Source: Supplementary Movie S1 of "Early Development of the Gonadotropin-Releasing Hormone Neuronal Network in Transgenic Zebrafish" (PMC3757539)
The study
The authors use live confocal imaging of transgenic zebrafish embryos to follow several populations of neurons that express gonadotropin-releasing hormone 3 (GnRH3), in the brain and the peripheral nervous system, and also test their electrical activity and synaptic markers.

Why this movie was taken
It is part of the basic description of the GnRH3 neurons of the trigeminal ganglion, a peripheral population. One live, untreated GnRH3:EMD embryo, dechorionated and embedded in agarose, is seen from the side (lateral view of the head). Green is Emerald GFP (EMD) driven by the GnRH3 promoter, so it reports promoter activity, not the hormone itself; not every green cell in this line has been verified to contain GnRH3. Single panel; each image is a projection of a confocal z-stack (0.5 µm steps). Images were taken every 30 min from 17 to 24 hours post fertilization (hpf); the hpf is printed at the top. The file opens with a title card. No scale is given for the movie.

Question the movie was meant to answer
How do the trigeminal GnRH3:EMD neurons and any processes they form change over this period, and in what manner do any processes move?

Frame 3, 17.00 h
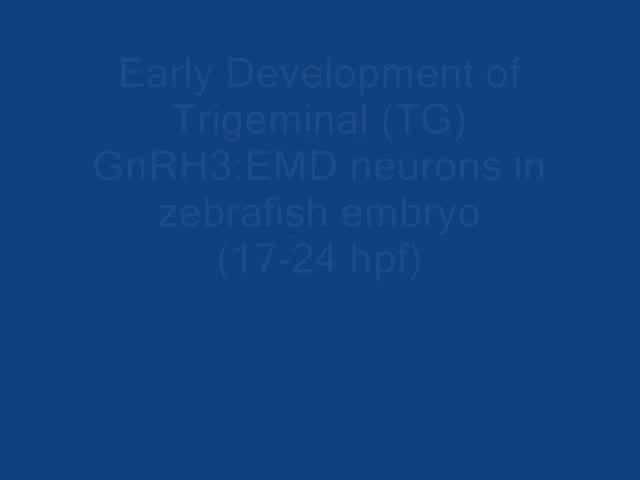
Trigeminal ganglion neurons are the head's touch, heat and pain sensors, and this movie follows the subset that switches on the GnRH3 promoter early. In other zebrafish work, these neurons arise from cranial placode and neural crest, gather into a ganglion on each side between eye and ear, and then become polarised. Each sends a central axon into the hindbrain and a peripheral axon that branches beneath and within the skin. Growth cones drive this outgrowth: actin-rich filopodia sample the surroundings, microtubules stabilise favoured branches, and contact with neighbouring arbors can repel a branch, so extension and retraction normally alternate.

Emerald GFP will report promoter activity and, by filling the cells, should outline somata and processes; it does not show the hormone, and why sensory neurons would use this promoter so early is unclear. The experiment asks how these cells and their processes change from 17 to 24 hpf, and whether processes advance steadily or probe and withdraw. Sampling every 30 min will miss faster filopodial movements.

The neurons' starting state cannot yet be judged, because this frame holds only the title card, naming the population and the 17–24 hpf window. I would expect clustered somata with few or short processes, but that remains to be seen.

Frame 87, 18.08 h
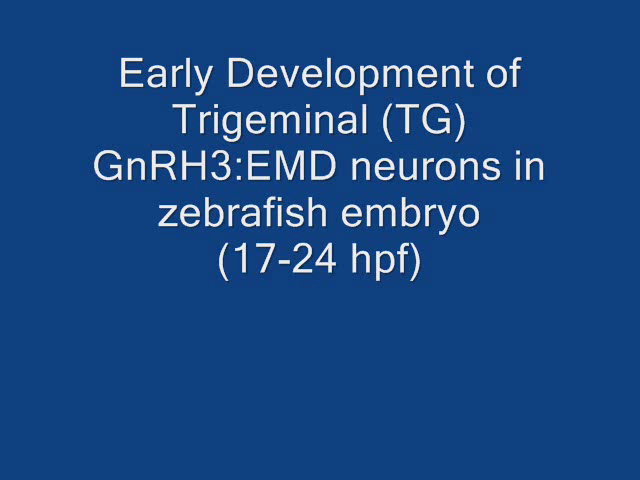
The trigeminal GnRH3:EMD neurons are still out of view: the whole interval is title card, so it says nothing about whether their somata have clustered, switched on the promoter more strongly or begun to send out processes. The times assigned here, up to 18.08 h, come from the frame number and run through the card, so they should not be read as an hour of embryonic development in which the neurons stayed quiet. The hpf printed on the images will be the clock to trust once the embryo appears.

The starting state therefore remains open. The first image of the embryo should show whether these neurons already carry processes at about 17 hpf, or whether outgrowth begins within the recording.

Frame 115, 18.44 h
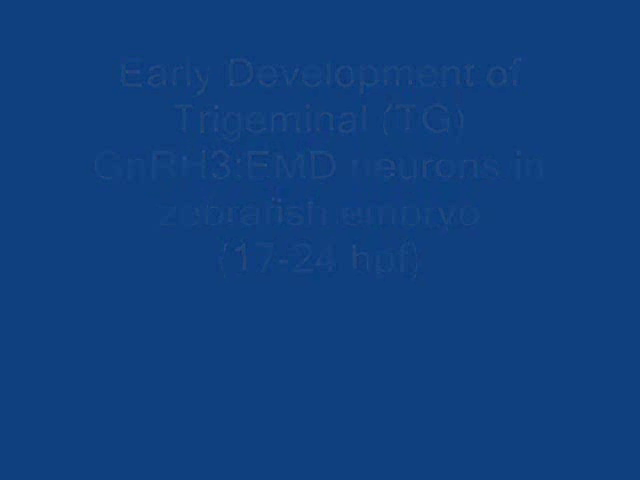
The trigeminal GnRH3:EMD neurons have still not been shown: the title card is only fading out, so the loss of brightness here is an editing transition and not a fall in promoter activity or bleaching of Emerald GFP. Nothing can yet be said about the neurons' clustering, reporter level or outgrowth, and the 18.44 h label is not an embryonic age.

When the embryo appears, the most telling feature will be whether its labelled somata already carry processes. If they do, these neurons polarised before recording began, and the movie can address only how their arbors extend and withdraw. If they do not, it may capture the onset of outgrowth as well. Faint processes could be missed at first, because a cell that has only recently switched on the promoter probably holds too little Emerald GFP to fill a thin neurite visibly.

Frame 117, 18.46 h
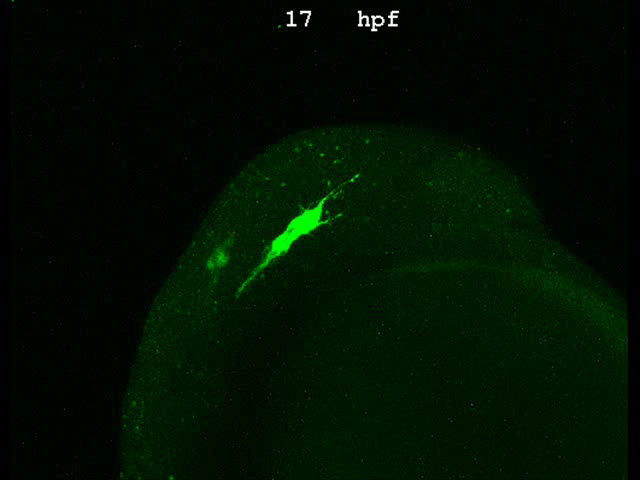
The trigeminal GnRH3:EMD neurons are already polarised at the printed 17 hpf, so outgrowth began before recording and the movie can follow how the arbor is remodelled but not how it starts. Their somata form a tight, elongated cluster, filled so brightly with Emerald GFP that individual cells cannot be counted, so the promoter must have been active for some time. In other work on this line, labelled trigeminal cells appear from about 15 hpf and number about six or seven at 18 hpf (PMC4122407).

The cluster sends processes from both ends. A thicker, tapering bundle, probably several axons running together, leaves one pole; a long, thin neurite with a small swelling at its tip, likely a growth cone, leaves the other beside shorter branches. Fine filopodia-like spikes also project from the somata. The bundle runs parallel to the head's dorsal outline, apparently toward the trunk, so it is probably central, heading for the hindbrain, and the thin neurites peripheral.

A fainter group nearby may be the opposite ganglion seen through the head, or cells with weaker promoter activity.

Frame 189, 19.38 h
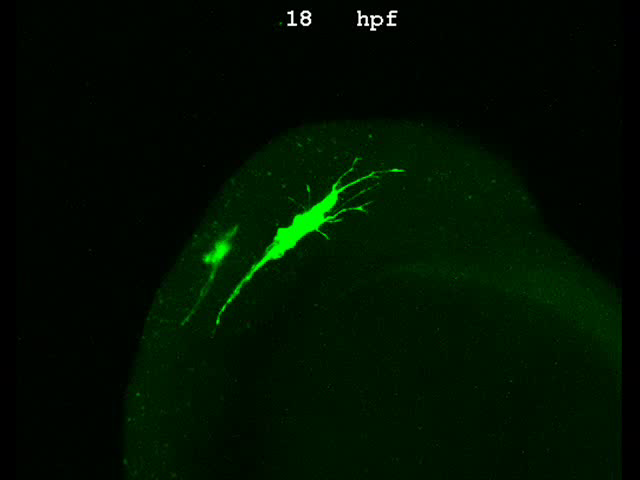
The trigeminal GnRH3:EMD neurons are extending axons from both poles of the ganglion, but in different styles. From the printed 17 to 18 hpf, the presumed central bundle lengthens by a similar amount in each half hour and stays compact, unbranched and gently curved, as expected of axons following a shared path, probably guided by a leading axon. On the peripheral side the longest neurite also advances in both steps, while others lengthen or become visible around it until the ganglion carries a fan of several processes, some forked at the tip. Those forks are probably growth cones splitting to explore the tissue. No major process shows a net retreat, though brief withdrawals could fall between images; the short spikes on the somata change, but cannot be followed individually.

The fainter group now shows its own process running parallel to the central bundle, which favours the opposite ganglion over unrelated cells. Its brightening fits Emerald GFP accumulation, but altered imaging contrast may contribute.

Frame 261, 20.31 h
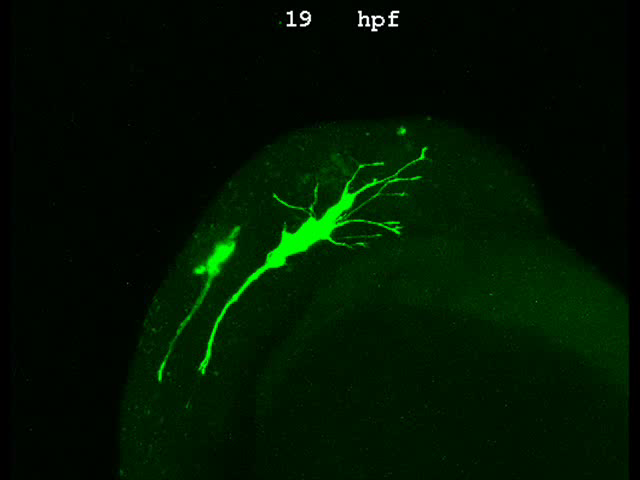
The trigeminal neurons keep driving both sets of processes outward, steadily along the central path and more exploratively at the periphery. From the printed 18 to 19 hpf, the presumed central bundle lengthens about equally in each half hour, somewhat faster than before, and the fainter group's process keeps pace beside it. This supports paired ganglia following matching cues. The bundle also looks thicker and brighter, perhaps because later axons are joining the pioneers or because Emerald GFP is accumulating. A faint punctum ahead of its front at 19 hpf hints that a thinner tip already reaches farther.

Peripheral growth cones steer as they extend. At 18.5 hpf two anterior neurites touch or overlap, with small side branches between them; by 19 hpf those links are gone and the tips point apart, but the shafts still overlap farther back. Contact repulsion could part the tips, yet it has not separated the shafts unless they lie at different depths. At least one of the short spikes earlier called filopodia-like has become a substantial neurite, while its neighbour lengthens much less. No major process shows net retraction.

A round, process-free cell appears near the dorsal head margin at 19 hpf, having been undetectable at 18.5. It may have just switched on the promoter or moved into the imaged depth; its identity, like that of faint patches nearby, is unknown.

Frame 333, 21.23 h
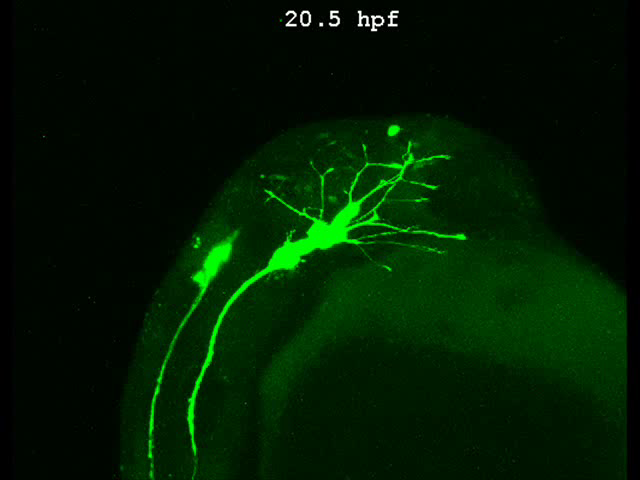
The trigeminal neurons now combine long-range central growth with growing peripheral branching. Very thin, faint segments run ahead of each bright central front and already reach the edge of the field by 19.5 hpf, so the true tips can no longer be followed from then. The near bundle's bright front then fills this route unevenly, advancing much less from 19.5 to 20 hpf than in the half hours on either side. This supports pioneer axons leading followers, though Emerald GFP filling could contribute; earlier notes probably tracked the bright front and may have missed the true tips.

Peripherally, a neurite on the ventral side extends far forward, while a dorsal one lengthens and then forks into a Y by 20.5 hpf. The anterior neurites stay overlapped and a third now meets them, which further weakens simple contact repulsion unless they lie at different depths. Small side spurs seen at 20 hpf shrink by 20.5 hpf, and a ventral neurite loses one tine of its forked tip while the tip itself gains ground: selective withdrawal amid net growth. The somata now form distinct lobes, suggesting cells rounding or rearranging within the ganglion.

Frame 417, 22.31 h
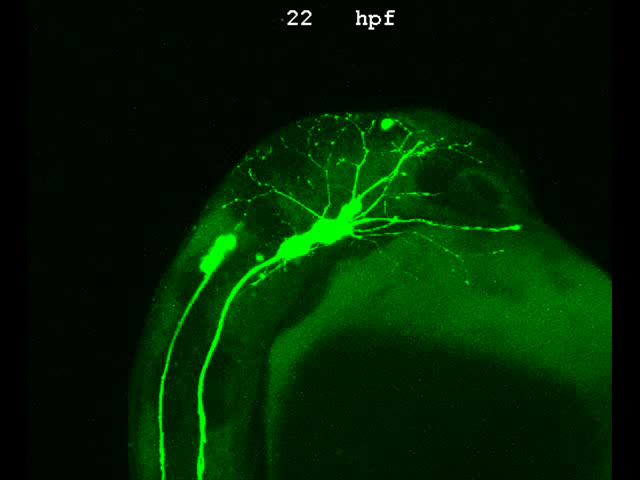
The trigeminal neurons have shifted from sending out a few leading neurites to filling peripheral territory with fine branches, pruning as they go. From 20.5 to 22 hpf, the posterior-dorsal neurite opens a small fork at its tip into two daughters that both lengthen. The dorsal neurites branch repeatedly until thin, beaded twigs reach the dorsal margin of the head, probably spreading beneath the skin. The beads may be varicosities or cargo, or twigs dipping below detection.

Growth is selective. A side branch that reached the neighbouring anterior neurites at 20.5 hpf shrinks to a swollen stub by 21 hpf and is resorbed by 21.5, while its sister extends. A second side branch, sprouting farther along that sister at 21 hpf, shrinks to a node by 22. In wild-type Rohon–Beard sensory axons, retraction within 30 min is the commonest response to contact (PMC9596160), so the first loss fits contact repulsion, although the anterior neurites still overlap.

The eye is now discernible: the anterior-dorsal group passes above it, while the longest ventral neurite advances below it. One ventral branch lengthens to 21.5 hpf, then becomes faint and broken, from thinning or withdrawal. The central bundle looks stouter to the field edge, consistent with added followers or Emerald GFP filling. At 21 hpf a thin sprout appears alongside it, and a small round labelled cell appears by its root.

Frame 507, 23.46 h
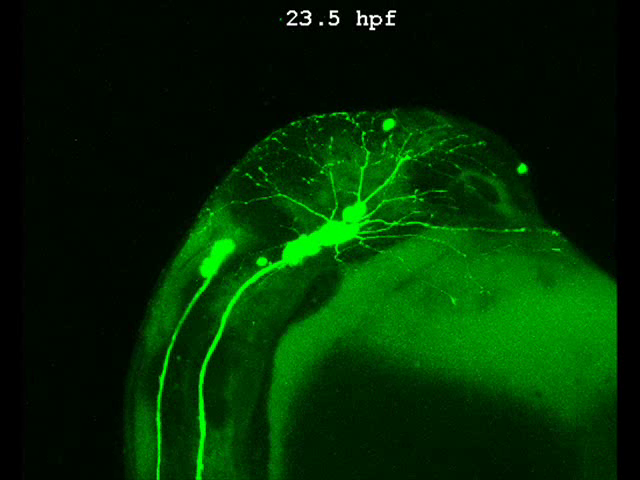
The trigeminal neurons keep spreading their peripheral arbor, and steady advance by leaders coexists with probing by side branches. From 22 to 23.5 hpf the neurite below the eye gains roughly similar ground in each half hour, reaching the head–yolk boundary. Its shaft becomes thinner and more beaded, and the blunt tip becomes slender. Ventral to it, a faint tip on an intermittently visible thread moves forward faster and nearly draws level. Another ventral thread reappears and creeps over the yolk, so the broken ventral signal noted earlier probably reflected thinning more than withdrawal.

Side branches are rebuilt as well as lost: the node on the neurite below the eye carries two spurs at 22.5 hpf, and by 23.5 one is gone while a thin branch extends from this site toward the eye. The sprout beside the central bundle shortens and fades but does not wholly disappear. Dorsally, thick leading shafts divide into fine twigs over the eye and along the head margin, probably innervating skin.

The central bundle stays compact. A round, process-free spot in front of the eye, faint at 22.5 and bright by 23 hpf, may be another cell switching on the promoter; its identity is unknown.

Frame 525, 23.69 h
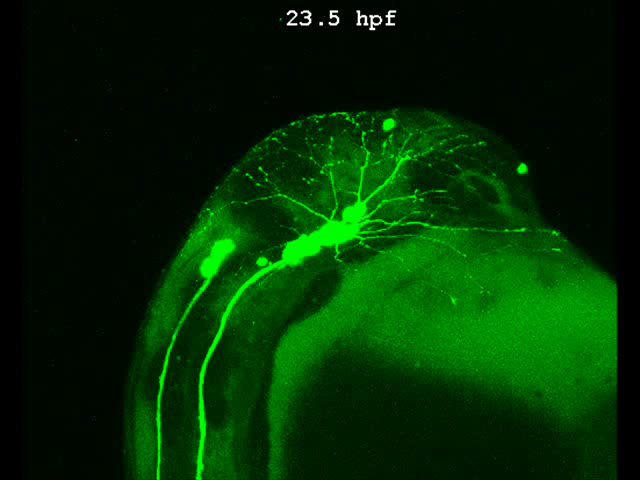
The trigeminal neurons show no new growth or pruning here, because this is the same 23.5 hpf image held on screen: the printed age and every twig tip are unchanged. The stillness is therefore not a pause in outgrowth, and the arbor's state at 24 hpf is not yet shown.

The held image does expose an asymmetry. The near ganglion carries both a compact central bundle and a broad peripheral arbor, whereas the second group shows a central-type axon bundle running parallel to it and no clear peripheral arbor. A short, blunt extension at its other pole, visible in many earlier images, is now lost in the surrounding glow, so this group was polarised too. If it is the opposite ganglion, its peripheral branches probably spread under the far-side skin, too deep or too dim for this stack. The missing arbor leaves that identity likely but unproven. A small round labelled cell beside the root of the near bundle has no clear process of its own; it could be a late-labelled or displaced ganglion neuron, but this image cannot tell.

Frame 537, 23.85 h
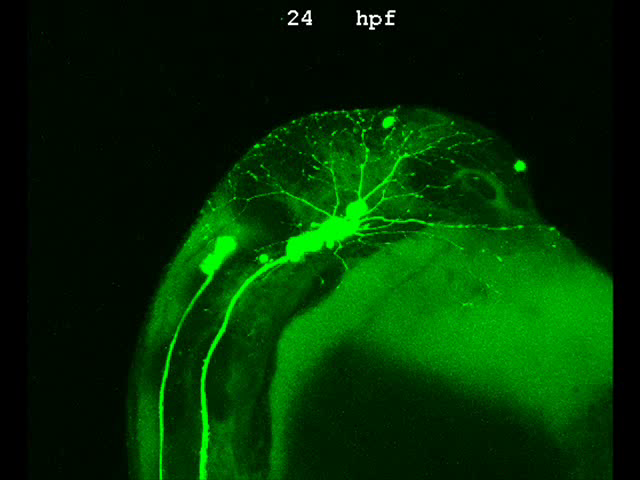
By the printed 24 hpf the trigeminal neurons are refining an established peripheral arbor, with some tips stalling as others grow. The neurite below the eye, which had advanced in every earlier half hour, now shows no clear gain at the head–yolk boundary. Its shaft is more beaded and its tip reduced to small puncta, so it may have paused there, or its finest end may have dropped below detection. The ventral tip that had nearly drawn level is also reduced to a faint punctum, without further advance.

Over the yolk, a compact splayed growth cone is replaced by a flatter, spread tip slightly farther on. This is probably the same cone turning or branching, although its shaft is no longer traceable. A short neurite on the ventral side of the ganglion lengthens toward the yolk while a longer thin one beside it fades. The thin side branch from the neurite below the eye also breaks up into isolated puncta. Withdrawal or thinning could explain these losses, but over the yolk the brighter tissue glow also hides faint branches. Dorsal twigs keep extending modestly above the eye.

The main trunks and both central bundles persist, so remodelling falls mainly on distal and side branches: net outgrowth with local probing and loss, rather than uniform advance.

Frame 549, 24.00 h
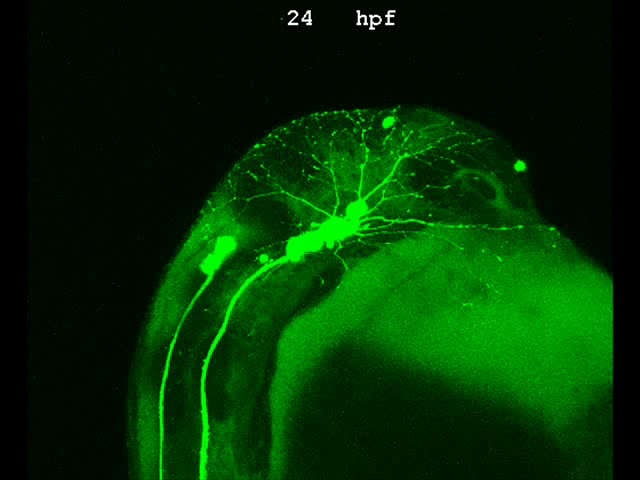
The trigeminal neurons show no further growth or pruning here, because the printed 24 hpf image is simply held to the end of the movie. The stalled tip below the eye therefore cannot be classed as a pause or a final stop.

The held image helps with two uncertain structures. Fine beaded threads lie along the head margin beside the second group, but at least some continue the near ganglion's posterior-dorsal neurite, which had been growing that way; they are not evidence of a peripheral arbor from the second group, although a projection cannot exclude one. The small round cell by the near bundle is flanked by small puncta. These could be its first processes, but beaded threads from the ganglion pass close by, so the cell cannot yet be called a neuron extending processes.

Over the recorded 17–24 hpf, then, the ganglion laid down a compact central bundle, whose bright front advanced in every half hour while it could be followed, and a branched peripheral arbor by uneven extension, forking and selective loss. The 30 min sampling leaves the underlying growth-cone movements, and the cause of each withdrawal, unresolved.

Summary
Trigeminal sensory neurons link head skin to the hindbrain; each typically sends one axon centrally and one that branches peripherally. In this embryo, the GnRH3:EMD neurons were already clustered, strongly labelled and polarised at the printed 17 hpf, with a short tapering bundle at one pole and a long thin neurite with shorter branches at the other. From 17 to 19 hpf the presumed central bundle lengthened in every half hour, slightly faster after 18, while the peripheral side became a fan of processes. By 19.5 hpf thin central segments reached the field edge and the route behind them then thickened, probably as followers joined pioneers, though reporter filling could contribute. From 20.5 to 23.5 hpf the peripheral neurites forked into fine, beaded twigs that reached the dorsal head margin, passed above and below the eye and extended over the yolk, while side branches came and went. By 24 hpf the neurite below the eye had stalled or faded at its tip, and remodelling fell mainly on distal twigs. A second group, probably the opposite ganglion, grew a parallel central bundle.

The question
The movie answers this partly. It clearly shows net outgrowth and growing complexity: a short bundle and a few thin neurites at 17 hpf become a long, compact bundle plus a many-branched arbor by 23.5–24 hpf. The two sides move differently. The central bright front advances in every half hour from 17 to 20.5 hpf, fairly evenly until 19, as expected from zebrafish Rohon–Beard neurons, whose central axons grow without substantial pausing or retracting (PMC3121664). Peripheral processes extend unevenly, turn, fork and sometimes withdraw: one side branch shrank to a stub by 21 hpf and was gone by 21.5, while another shrank to a node by 22, a thin branch extended from that site by 23.5, and it broke into puncta by 24. Main trunks showed no clear net retreat between images. The onset of outgrowth precedes recording, central tips leave the field, rising tissue glow hides faint twigs over the yolk, and 30 min sampling hides rapid extension–retraction cycles and individual neurons.

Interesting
First, one peripheral branch shrank after apparently touching neighbours, whereas other anterior neurites overlapped from 18.5 hpf and persisted. In wild-type Rohon–Beard peripheral axons, contact is usually followed by retraction (PMC9596160), so the persistent overlaps may be crossings at different depths. Confidence is low, because a projection cannot prove contact. Sparse two-colour labelling, imaging every minute in three dimensions and ablating a neighbour would test it.

Second, thin segments ran ahead of the bright central bundle (19.5–20.5 hpf) before it thickened, suggesting pioneers leading followers. Confidence is moderate; slow Emerald GFP filling could look the same. Membrane-labelling single neurons would separate these, and ablating the earliest axon would test whether followers need it.

Third, two process-free cells appeared abruptly outside the ganglion: one near the dorsal head margin at 19 hpf, the other in front of the eye, bright by 23 hpf. The second might be an early terminal nerve GnRH3 neuron, since that population appears around 20 hpf in this line (PMC4122407) and the paper's terminal nerve movie shows labelled neurons with axons by 24.5 hpf. Either could instead be a skin cell or unrelated expression. Confidence is low. Imaging beyond 24 hpf with GnRH3 in situ hybridisation and neuronal markers would identify them.

